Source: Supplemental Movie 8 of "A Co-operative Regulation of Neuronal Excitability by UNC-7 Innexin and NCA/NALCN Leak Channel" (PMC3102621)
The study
The authors combine genetics, muscle electrophysiology, immunostaining and behaviour in C. elegans to ask how UNC-7, a gap junction protein, influences neuronal activity, and whether it needs to form gap junctions to do so.

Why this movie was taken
It belongs to a set of locomotion movies comparing unc-7 null worms given different forms of UNC-7. This animal is unc-7(e5), a null allele, carrying a transgene that expresses C191A UNC-7 under a pan-neuronal promoter. In C191A, the second of four extracellular cysteines is replaced by alanine, a change predicted to prevent gap junction formation without much effect on hemichannels. Companion movies show wild type, unc-7(e5), and unc-7(e5) with wild-type or Cys-less UNC-7. One worm is filmed in a single low-magnification transmitted-light view; no fluorescent marker is shown. Frame interval, scale, and whether the worm was touched or the plate moved are not stated.

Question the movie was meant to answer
How does this worm move and hold its body when C191A UNC-7 is the only UNC-7 supplied to its neurons?

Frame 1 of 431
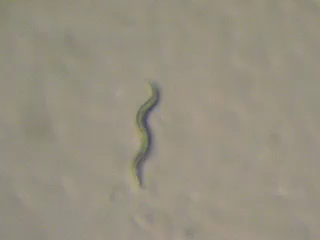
The worm's body posture is the readout of its motor circuit. In C. elegans, command interneurons drive cholinergic motor neurons, B-type for forward and A-type for backward movement. These excite body-wall muscle on one side while GABAergic D-type neurons relax the opposite side, and the resulting dorsal and ventral bends travel along the body and push it over the agar. UNC-7 is an innexin in this circuit; from other work, it contributes to gap junctions between command interneurons and motor neurons, and unc-7 nulls move with jerky, kinked bends. Here the null's neurons are supplied only with C191A UNC-7, predicted to spare hemichannels but not gap junctions. If smooth waves return, UNC-7 probably supports locomotion without coupling cells, perhaps by influencing the NCA leak channel; if kinking persists, coupling is probably needed.

At this moment the muscles hold an orderly posture: rounded bends alternate from side to side along the whole body, roughly two wavelengths, with no sharp kink. Excitation and relaxation therefore appear well patterned along the body. One still frame cannot show whether these bends propagate, in which direction, or how fast, and at this resolution I cannot confidently tell head from tail.

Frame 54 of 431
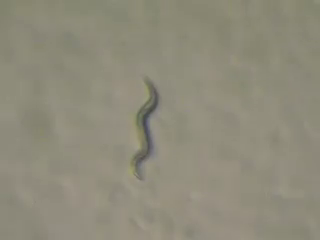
The motor circuit is now producing a travelling wave, though it moves the animal only slowly. The worm slides end-first along its own track by under a tenth of a body length, while the background stays nearly fixed. Its main bends hold roughly their places on the agar as the body passes through them, so relative to the body they travel toward the trailing end, as propulsive waves should.

The trailing end swings from side to side, then hooks sharply in the second half of the interval and deepens the bend behind it. Because this end looks blunter and more mobile, and the leading end tapers to a fine point, the worm is probably backing up. If so, A-type motor neurons would be driving the body while head motor neurons steer the tip independently; forward movement remains possible. The mid-body bends stay rounded, so C191A UNC-7 is at least compatible with coordinated propagation, but so brief an advance cannot establish rescue.

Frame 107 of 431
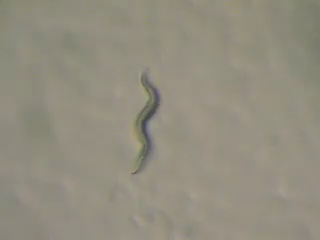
The motor circuit stalls and then resumes its travelling wave, so propulsion is intermittent. At first the bends through the leading half hold still while the trailing end unhooks and the rear of the body relaxes into a long, shallow curve. Muscle there is changing length without driving the animal along, probably because local motor drive has fallen out of step with the rest.

Late in the interval the worm slides on in the same direction, by about 6% of its length. Its mid-body bends deepen slightly and a new bend forms at the leading tip. That renewed alternation suggests motor neurons can still coordinate neighbouring segments with only C191A UNC-7, though a spontaneous pause is equally possible, and unc-7 nulls can move in bouts too.

The trailing tip keeps flicking from side to side and looks thin, then blunt and dark, then thin again as it turns, so its outline cannot identify it. The flicking, which the leading tip does not share, resembles head movement. Backing up under A-type motor drive therefore stays the better guess, with B-driven forward movement still possible.

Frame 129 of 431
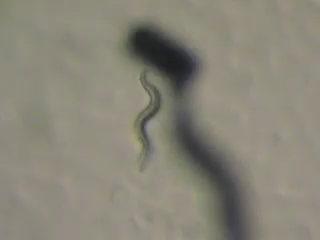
The motor circuit is idling: body-wall muscle holds the same alternating bends with almost no propagation, and the worm makes no measurable progress. Sustained tone without a travelling wave suggests that little propulsive drive is reaching the motor neurons, although a spontaneous pause would look the same.

Only the end farther from the pick's final position keeps moving, with its tip swinging slightly from side to side. Such tip movement while the body rests resembles head foraging, so a reversal in the earlier bouts is again plausible, and I still cannot assign head and tail securely.

A worm pick now sweeps over the animal from that end toward the other, probably in preparation for a prod. It stays blurred, so it is likely above the agar, and no contact or withdrawal is visible. The touch receptor neurons have therefore probably not been tested yet, and the lack of response says nothing about C191A UNC-7. Any later movement may be evoked rather than spontaneous.

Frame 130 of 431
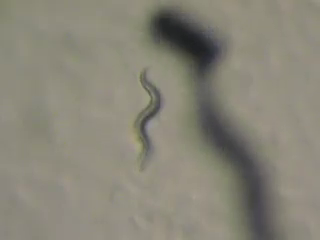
The worm's motor circuit does not visibly change its output over this single-frame step. The body-wall muscles hold the same rounded, alternating bends in the same places, while the still-blurred pick moves away from the nearer end. That tip looks slightly straighter, but the pick's shadow has just cleared it, so this is not good evidence of a muscle response.

No recoil or new body bend appears. A touch-evoked escape would need touch receptor neurons to activate command interneurons and then A- or B-type motor neurons, and one frame is probably too short for that sequence to show as movement. Contact has not been demonstrated either, so the stillness cannot be read as a sensory or motor defect, or as a failure of C191A UNC-7. The next frames matter more: they can show whether the circuit turns this held posture into a travelling wave.

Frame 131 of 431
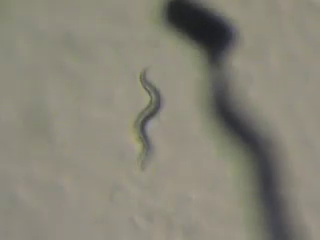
The motor circuit still holds the worm in its resting posture. The body-wall muscles keep the same rounded, alternating bends in the same places, and no wave starts at either end. The tip farther from the pick may shift very slightly, but by no more than the frame-to-frame blur, so it adds nothing to the question of which end is the head.

The pick, still out of focus, withdraws farther from the worm without visible contact. The touch receptor neurons have therefore probably not been engaged, and the lack of escape says nothing about whether C191A UNC-7 supports the touch circuit. The stable posture shows only that muscle tone stays patterned along the body while propulsion is absent; passive resistance from the agar could also help hold that shape.

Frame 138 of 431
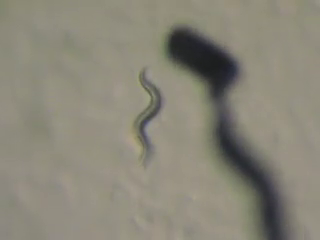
The worm's motor circuit remains without propulsive output, and the only muscle activity visible is local, at the end farther from the pick. That tip gradually draws back by a few percent of body length and turns slightly to one side, while the other tip and the rounded mid-body bends stay where they were. The shift builds over several frames, so it is probably real. A small tip movement over a still body fits head foraging, in which head motor neurons act independently of the body's A- and B-type neurons. This modestly favours that end as the head, though tail movement is not excluded.

The pick's withdrawal was only temporary: it now swings back toward the opposite end, still without visible contact. If that end is the tail, a touch there would normally engage PLM touch receptor neurons and promote B-type-driven forward movement. That response, and what C191A UNC-7 contributes to it, remains untested.

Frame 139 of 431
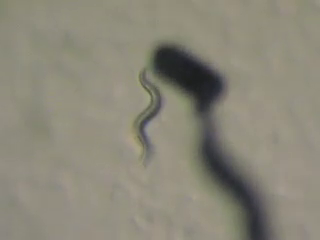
The worm's motor circuit still produces no propulsion: the body-wall muscles keep the same rounded, alternating bends in the same places as the pick closes in beside the nearer end. That tip neither recoils nor bends away, and any shift at either tip is within frame-to-frame blur, so the slow drawing-back seen at the far tip does not visibly continue over this single step.

The pick is still out of focus and a narrow strip of agar separates it from the worm, so contact is not shown and the touch receptor neurons have probably not yet been engaged. The stillness therefore says nothing about how well C191A UNC-7 supports an escape. If the pick does touch, the direction of any response would help assign the ends: withdrawal led by the far end would fit PLM-evoked forward movement if the touched end is the tail, or an ALM/AVM-evoked reversal if it is the head.

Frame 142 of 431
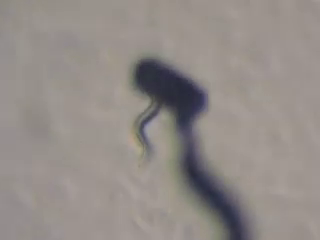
The motor circuit still produces no travelling wave, and the only muscle activity I can see is at the tip farther from the pick. That tip flicks to one side by a few percent of body length over successive frames without measurably extending or drawing back, while the bends behind it stay fixed. This resembles head foraging, with local motor neurons working independently of the idle body circuit, and modestly strengthens the case that this end is the head; tail movement remains possible.

In the last frame the pick abruptly sweeps over the opposite end and nearly half the body. Its edge looks a little sharper, so it has probably been lowered, but it hides any contact or local recoil. The exposed part is neither pushed nor bent, so no escape has spread there yet. If touch receptors have just been stimulated, any motor response is still to come; the current stillness does not test C191A UNC-7.

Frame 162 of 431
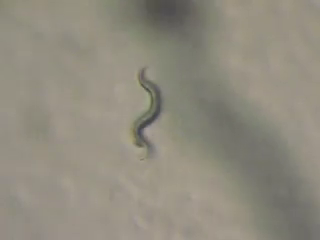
The motor circuit launches no escape run after the pick sweeps over the worm, but the end farther from the pick is active. Over these 20 frames that tip draws in by about 6% of body length as the last bend before it deepens, while the opposite tip stays put and reappears still gently hooked when the pick lifts. The mid-body bends stay rounded and creep only slightly toward the shortening end. Muscle is therefore folding one end rather than driving the whole body, which would need a wave along its full length; A- and B-type motor neurons are probably receiving little locomotor drive.

The drawn-in end is pale, with a small dark tip apart from a darker edge behind it. It may be partly lifted off the agar, which would exaggerate the shortening. This is movement of a mobile end, so it remains compatible with a head.

A touch response cannot be judged, because contact was hidden and the pick then only hovers, far out of focus. In other work, UNC-7 supports gentle-touch sensing in the touch neurons themselves, independently of gap junctions (PMC7010410), a function C191A might spare.

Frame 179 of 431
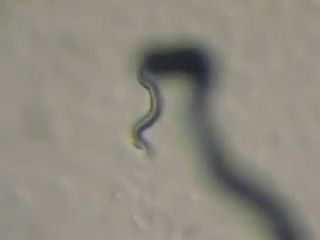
The motor circuit stays idle while the pick descends, so nearby movement alone does not trigger locomotion. The body-wall muscles hold the same rounded, alternating bends in the same places, and no travelling wave starts as the pick comes beside the mid-body and then moves toward the nearer end. The faint far tip looks slightly shorter and less hooked in the last frame, but its contrast is too poor to call this withdrawal or foraging.

The pick's darkening, sharpening edge shows it is now much closer to the agar. It passes along the mid-body without visibly denting or displacing it, so firm contact there is unlikely. At the end it covers the nearer tip, where a touch may be starting, although any contact or local recoil is hidden. If touch receptor neurons are being engaged, the resulting command-interneuron and motor-neuron output has not yet reached the exposed body as a new bend. The touch response with C191A UNC-7 therefore remains untested.

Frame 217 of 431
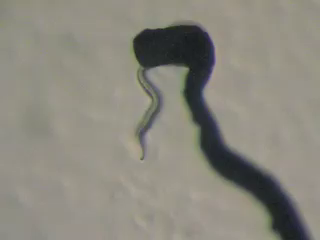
The worm changes posture as the pick settles beside it, but its motor circuit launches no clear escape. The pick comes into nearly the same focus as the body and moves back and forth over the covered end, so contact is likely, though still hidden. The fine hook at the far end opens as the pick descends, by about frame 198. From about frame 204 the whole far end then swings to the other side by roughly 6% of body length, and the mid-body bends become slightly shallower. Neither end withdraws and no new bend travels along the body.

The exposed bends do not follow the pick's back-and-forth strokes, so simple traction is a poor explanation. Muscle on the inner side of the terminal bend is probably relaxing while the opposite side contracts, perhaps because touch-driven input has disturbed the held pattern; spontaneous movement is also possible.

The far tip is now clearly seen as a narrow end with a small dark point. It was blunter when seen earlier, so its outline still does not assign head and tail. Its side-to-side swing keeps it plausible as the head, in which case the pick would be at the tail.

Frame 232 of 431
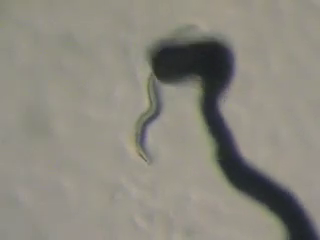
The pick probably displaces the worm passively, while the body-wall muscles also seem to reshape its posture; the motor circuit still launches no clear escape. As the pick moves outward and returns, the exposed bends and far tip follow by a few percent of body length, then end slightly farther from the covered end. The part beside the pick shifts sideways and leaves a pale groove where it had lain. This shared motion makes contact and traction likely, though contact itself remains hidden.

After the return, the bend nearest the pick flattens and shifts away from it by more than the far tip itself moves, while the far end swings back to its former side and extends by about 5%. Muscle is probably active at that end. Curvature moving away from the pick would be a tail-to-head, A-type-like pattern if the far end is the head, or the reverse if it is the tail. However, the worm gains no ground along its own axis, and compression by the pick could buckle the body similarly.

Neither effective forward propulsion nor a coordinated reversal is shown, so the touch response with C191A UNC-7 stays unresolved. The pick now blurs, probably lifting, which should make any later movement easier to attribute to muscle.

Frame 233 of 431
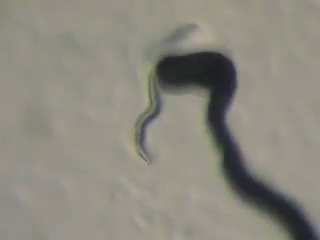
The worm's motor circuit still produces no visible escape over this single-frame step. The body-wall muscles hold the same alternating bends, and the tapered far tip stays in place. Any shift in the bend nearest the pick is too small to separate from blur, so the redistribution I described before does not clearly continue as a travelling wave.

The pick moves back along the worm by roughly a tenth of its length, yet the exposed bends do not follow. It is therefore probably clear of the body, or sliding past it, and the posture is being held by muscle tone and agar resistance. More of the near end emerges beside the pick, uncovered rather than advancing.

A furrow-like mark appears where the pick had been and is probably dented agar. That would mean the pick had been pressed down there, which makes earlier contact with the worm's near end more plausible, while its blurred edge now fits lifting. With contact hidden at the time and only one frame elapsed, the touch response with C191A UNC-7 stays unresolved.

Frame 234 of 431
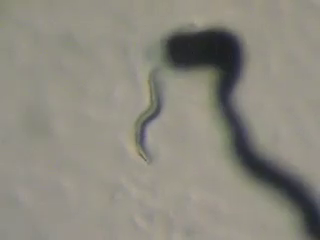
The worm's motor circuit still shows no escape. The body-wall muscles keep the same alternating bends, and the far tip stays in place as the pick moves away beyond the opposite end. The body does not follow the pick, so this step gives no sign of traction, and the nearly unchanged shape fits maintained muscle tone plus agar resistance.

The pick's blurrier edge suggests it is lifting, so any mechanical stimulus is probably easing. More of the near end is exposed, but it fades into the pick's soft margin, so I cannot tell whether that end is withdrawing or still partly hidden.

The pick now covers most of the furrow, leaving only a pale margin visible, so its apparent fading says nothing against dented agar. One frame is too short to judge a delayed touch response with C191A UNC-7.

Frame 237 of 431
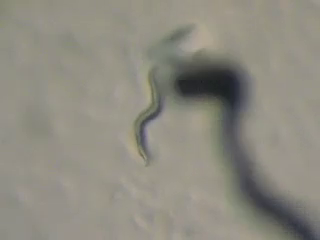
The worm's body-wall muscles begin to reshape the held posture as the pick lifts away, although no propulsion follows yet. The apex of the mid-body bend shifts by about 4% of body length away from the far tip and toward the end the pick had covered, and the bend sharpens. The far end straightens and extends slightly. The pick is well out of focus and moves sideways without the body following it, so muscle rather than traction probably drives the change. If the far end is the head, this direction fits a weak B-type forward wave starting behind it; release of earlier compression is another possible cause.

The furrow-like mark reappears where the pick had been and stays there as the pick moves off, which supports dented agar. The pick therefore probably pressed the agar just beyond the near end, making mechanical stimulation of that end more plausible, though contact with the worm is still unproven. That end fades into the distorted area, so a small withdrawal there could be missed. A touch defect with C191A UNC-7 cannot be concluded.

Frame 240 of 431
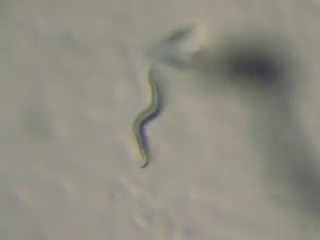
The worm's muscle becomes more active at the end farther from the pick, and the bend change I noted behind it continues weakly. The far tip hooks progressively to one side over three frames, the mid-body bend shifts a further 1-2% toward the other end, and the visible part of the near end holds its place. The pick is already lifting away and the body does not follow it, so traction is unlikely and local muscle contraction is the better explanation.

A terminal hook together with a bend shifting away from it is what the start of a wave at this end would look like. If this end is the head, B-type motor neurons could be starting forward movement; if it is the tail, A-type neurons could be starting a reversal. Independent tip movement remains possible. The body has not yet been displaced, so a delayed touch response is only a guess.

More of the furrowed agar is uncovered and stays put, which strengthens the case that the pick pressed just beyond the near end. Whether C191A UNC-7 supports propagation of this local activity along the whole body is not yet shown.

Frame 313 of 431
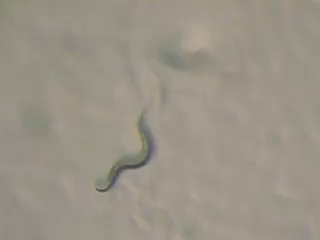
The motor circuit now drives sustained propulsion: the local bend at the far tip becomes a travelling wave, carrying the worm away from the pick by roughly 40% of its length. Bends stay nearly fixed on the agar while the body slides through, leaving a visible track, so relative to the body they pass toward the trailing end. The pick has cleared the worm by the time it moves off, which rules out traction.

The leading tip swings side to side and becomes blunter, while the trailing end tapers finely, which favours the leading end as the head. Head-first movement would fit B-type motor drive, perhaps after PLM touch neurons were stimulated at the tail, but a spontaneous run or a reversal remains possible.

Advance is mostly complete by frame 289; then the body nearly stalls while the leading tip hooks. Rounded bends propagate without a sharp mid-body kink, so the wave is locally well coordinated. That alone does not show rescue by C191A UNC-7: in other work, unc-7 nulls can also go forward for up to about one body length before kinking, and rescue was scored as smooth forward movement over several lengths (PMC2694797). Stopping after less than half a length fits little rescue at least as well.

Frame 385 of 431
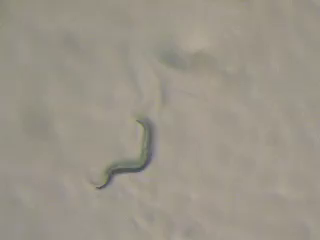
The forward run ends in a stall, and the body then changes shape with little net movement. Until about frame 337 the leading tip still extends and the trailing end is drawn slightly after it, tapering there to a hair-fine point, which strengthens the case that it is the tail. The tail end then hooks aside, and the leading tip withdraws along its own path. The body's centre slips back by only about 4% of its length, and the tail tip hooks over instead of retreating. This is at most a weak, abortive reversal. Curvature moving headward could reflect a switch from B- to A-type motor drive, but local contraction in a stalled animal explains it equally well.

The broad mid-body curve separates into a hook near the presumed tail and a tighter bend nearer the presumed head, until two nearly straight stretches meet at almost a right angle. This qualifies my last note, which saw no sharp mid-body kink: neighbouring segments now appear less smoothly coordinated, as in the kinked postures that stop unc-7 nulls in other work (PMC2694797). With C191A as its only UNC-7 the worm thus moves in a bout and then stops in an angular posture. One such stop does not prove a defect, because wild-type worms also pause and turn.

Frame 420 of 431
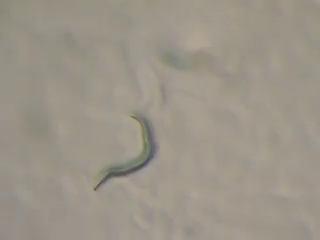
The motor circuit is now letting the body unbend rather than driving a clear wave. The hook at the leading tip of the earlier run opens first, by about frame 397. The near right-angle in the mid-body then rounds into a broad arc, most clearly over the last dozen frames. Muscle on the inner side of each bend is probably relaxing as excitatory drive falls, perhaps helped by D-type inhibition, with elastic recoil of the cuticle contributing.

The opposite end edges outward by under a tenth of body length, while the hooked tip stays nearly in place, so straightening explains most of this movement. The mid-body curve also shifts toward the presumed tail, not the head, which weakens my reading of an A-type-driven reversal. Both tips now taper finely, leaving head and tail uncertain.

The sharp bend was therefore transient, not a fixed kink. With C191A UNC-7 the worm can reshape its posture smoothly here, but propulsion has again lapsed, and that pause alone does not show a defect.

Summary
Command interneurons drive A- and B-type motor neurons, and alternating muscle excitation and D-type inhibition produce bends that must travel along the body to move the worm. Here C191A UNC-7 is the only UNC-7 supplied to the neurons. Over frames 1–107 the circuit produced short, slow advances of about 4% and 6% of body length, with rounded bends (about two wavelengths) passing toward the trailing end. From about frame 107 to 192 it nearly idled: the bends crept and deepened, and the trailing tip drew in by about a tenth of body length while a pick approached. No prompt escape was visible. The far end unhooked and swung around frames 190–217, while the pick worked at the opposite end and probably pressed the agar; some shifts at frames 217–232 were probably passive. As the pick lifted (234–240), the mid-body bend began to shift and the far tip hooked. A travelling wave then carried the worm about 40% of its length away from the pick, mostly by frame 289. The run faded by about frame 337; a near right-angle bend followed by frame 385 with little net movement, relaxing into a broad arc by frame 420. Head and tail were never securely identified, but the mobile, blunter end that led the main run is probably the head.

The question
With C191A as its only UNC-7, this worm holds rounded, alternating bends but moves little. It creeps, idles for long periods, and makes one run of under half a body length before stalling in an angular posture. That is not clear rescue. In the companion movies, the wild-type animal and the null given wild-type UNC-7 travel about a whole body length smoothly in under 200 frames, whereas a null worm prodded with a pick also makes a short advance, about a quarter of its length, and then stalls. The Cys-less animal likewise moves little after prodding. In other work, unc-7 nulls can go forward up to about one body length before kinking (PMC2694797). This worm therefore looks closer to the null than to the rescued animal, perhaps slightly better. That fits a need for UNC-7 gap junctions in sustained locomotion, if C191A blocks them as predicted, but low expression or a damaged protein could look the same. It does not exclude gap-junction-independent roles in neuronal excitability that crawling does not reveal. Single animals and unstated frame rates limit every comparison.

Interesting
1. Travel direction switched after the pick episode: early advances led with the end the pick later approached, whereas the main run led with the other. If that other end is the head, a weak backward drift gave way to forward movement after a tail prod, as touch shifting the balance from A- to B-type drive would predict. Confidence is low to moderate, because contact was hidden and the run may be spontaneous. Calibrated touches to identified heads and tails, with AVA and AVB calcium imaging, would test this.

2. The worm held deep bends for many frames with almost no propulsion. Tone may persist while wave-generating drive fails, or agar may simply hold the shape. The posture is clear; its cause is uncertain. Imaging muscle calcium during pauses, or silencing motor neurons optogenetically, would separate these.

3. About two wavelengths at the start gave way to one broad arc by frame 420, after a transient sharp bend. Coupling of bends between neighbouring segments may vary with circuit state, or this may be an ordinary turn or pause. Confidence is low to moderate. Curvature maps from many worms of all the genotypes, filmed at known frame rates, would test it.

